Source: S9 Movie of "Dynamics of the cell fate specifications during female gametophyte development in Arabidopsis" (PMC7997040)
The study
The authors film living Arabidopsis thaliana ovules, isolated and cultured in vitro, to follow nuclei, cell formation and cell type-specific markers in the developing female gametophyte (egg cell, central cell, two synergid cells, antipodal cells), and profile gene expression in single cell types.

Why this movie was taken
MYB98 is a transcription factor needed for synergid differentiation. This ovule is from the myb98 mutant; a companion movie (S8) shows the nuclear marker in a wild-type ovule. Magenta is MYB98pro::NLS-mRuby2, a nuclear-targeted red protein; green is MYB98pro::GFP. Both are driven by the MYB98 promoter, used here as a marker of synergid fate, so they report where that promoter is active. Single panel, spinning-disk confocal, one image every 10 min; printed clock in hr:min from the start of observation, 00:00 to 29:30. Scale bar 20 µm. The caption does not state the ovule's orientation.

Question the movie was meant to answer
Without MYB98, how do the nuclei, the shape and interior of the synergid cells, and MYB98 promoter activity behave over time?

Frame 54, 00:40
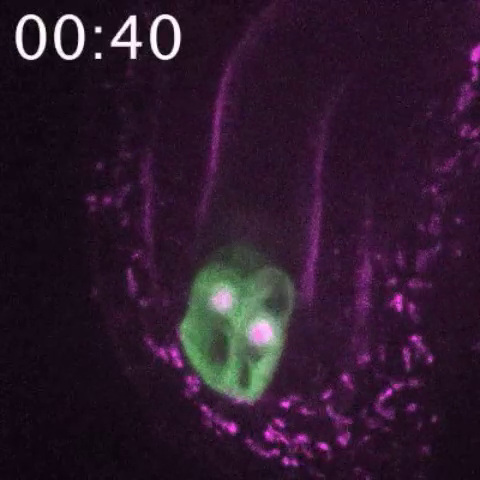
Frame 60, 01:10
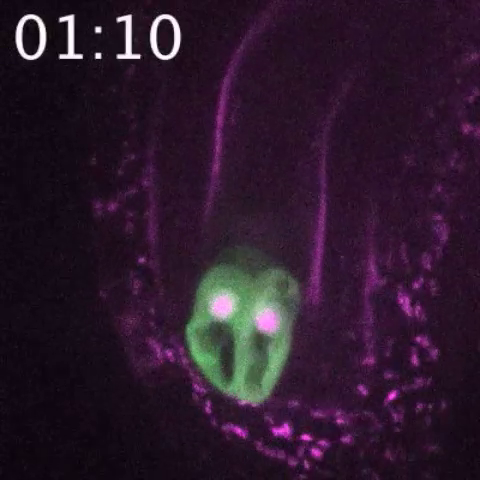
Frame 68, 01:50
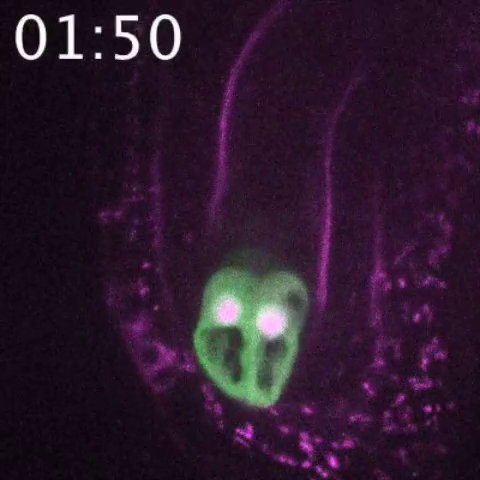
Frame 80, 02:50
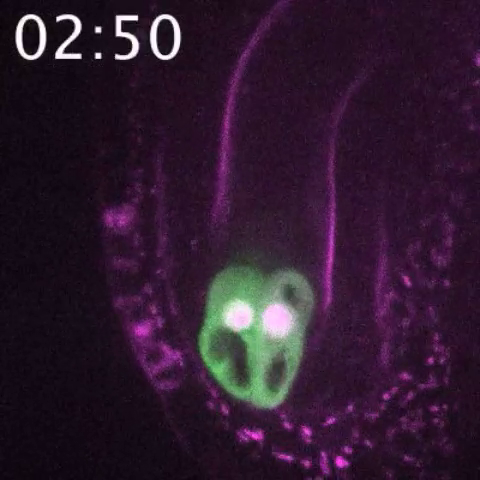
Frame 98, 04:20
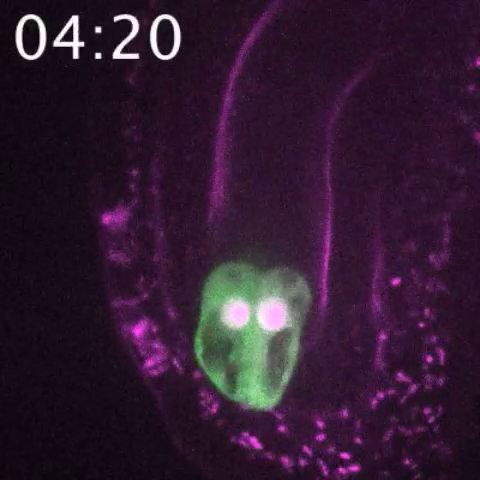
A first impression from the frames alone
Fast, reversible and largely uncoupled nuclear excursions in neighbouring cells. Seen: the nuclei repeatedly swap or separate in level and then return. The second nucleus is low at 06:50 and back beside its partner by 07:30, with most of the climb in one 10 min interval according to the notes, while the cell outline stays stable. Established: plant nuclei can be moved by actin and by reshaping cytoplasmic strands. Inference: MYB98 loss may leave nuclei unanchored, because the one wild-type ovule in the companion movie moved less. One ovule per genotype and unmatched stages make this suggestive only.

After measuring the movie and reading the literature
Restless nuclei in synergids lacking MYB98
In one ovule without the regulator MYB98, the nuclei of the two pollen-attracting helper cells shuttled up and down in steps about twice as large as in one companion normal ovule, a movement the authors had already reported and blamed on restless vacuoles.

Not tested, and not testable in these movies: a second myb98 ovule with marked nuclei, a matched wild-type double-marker ovule, and any label or inhibitor that would show the cause. What follows is one mutant ovule compared mainly with one wild-type ovule.

Synergids are the two cells beside the egg that attract pollen tubes. Normally each keeps its nucleus toward the micropyle with a large vacuole behind it. In this myb98 ovule 13 of 110 nucleus-steps exceeded 2.5 µm along the cell in 10 min; in the companion wild type none of 110 did. The right nucleus sank to 10.8 µm from the cell tip at 06:50 and rose 5.5 µm in the next interval, while the outline shifted only 2-3 px. Position error was about 0.1 µm. It looks smaller when lower (r = 0.46), so some motion is in depth.

Rms axial steps were 1.46 and about 1.9 µm against 0.83 and 0.85. Two more wild-type movies, measured more crudely, also gave small steps. Three results narrow the first reading. Neighbouring nuclei are uncorrelated in wild type too (0.07 versus 0.06), so independence is ordinary. Long-term range is larger for only one of the two mutant nuclei. The genotype difference is small in the first 3 h, which leaves room for stage or imaging stress; the mutant line carries an extra fluorophore, and the authors could not obtain the matching wild-type line.

Vacuoles lie on both sides of the mutant nuclei and rearrange between images. A high nucleus went with less chalazal dark area in its own cell, not its neighbour's (right r = -0.49, left -0.29), but the four other same-cell tests in that run did not support a push from below, and an earlier measure found nothing. Direction is unknown. Missing cytoskeletal anchoring, the first reader's idea, is possible and untested.

The source paper already reports this. It states that nuclei moved around in myb98, plots both nuclei from these two movies in Fig 4C, and attributes it to dynamic vacuoles. It describes the images as representative of 12 mutant and 6 wild-type recordings, which I could not check. I found no step-size or neighbour analysis in the passages read.

Verdict: a true observation, published in substance. What remains is a measured near-doubling of short-term axial steps in one ovule and a tentative vacuole link. Imaging at 1 min or less with tonoplast and actin markers in several ovules per genotype would decide the cause.

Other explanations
Likelihoods are not exclusive.
1. Focus shift or ovule drift as main cause, 0.05. For: nucleus smaller when lower (r = 0.46). Against: stable outline and a drift-free left-right measure that doubles. A depth component is likely.
2. Tracking or saturation noise, 0.01. Duplicate error 0.09 µm against steps of 1.5-1.9; jumps visible by eye.
3. Loss of cytoskeletal anchoring (the first reader's idea), 0.3. Compatible with axial excess; no test possible here.
4. Stage, stress or imaging difference, 0.3. S9 has two fluorophores and starts at 'FG5~', S8 has one; the authors could not obtain the wild-type double line; the difference grows during imaging, small in the first 3 h.
5. Egg-like behaviour from fate conversion, 0.1. Not tested; no egg-cell nucleus tracked.

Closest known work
PMC7997040 (opened), the source: same movie, phenomenon, wild-type comparison and vacuole cause. Left as new: step statistics for one ovule per genotype, the finding that wild-type neighbours are equally uncorrelated, and a tentative same-cell nucleus-vacuole correlation. PMC10980338 (opened): summary of Susaki 2023 on actin and microtubules in synergids; passages read do not mention nuclei or myb98. PMC10052382 (Susaki 2023, as listed in PMC10980338): tried, not in the open collection. PMC9513470, PMC6491811, PMC13596882: abstract openings only; nuclear position or movement in other mutants, stages or cells.

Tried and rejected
First blob tracker locked on to the clock digits, discarded. Sliding-window vacuole measure gave no link; a second, fixed-zone version gave 2 of 6 same-cell links, so it is only suggestive. Uncoupling as a mutant feature rejected. A general 'same range, faster' claim rejected: 1 of 2 nuclei. First S5/S6 tracker jumped between nuclei, replaced. S14 as a second myb98 nuclear test rejected, no nuclear marker.

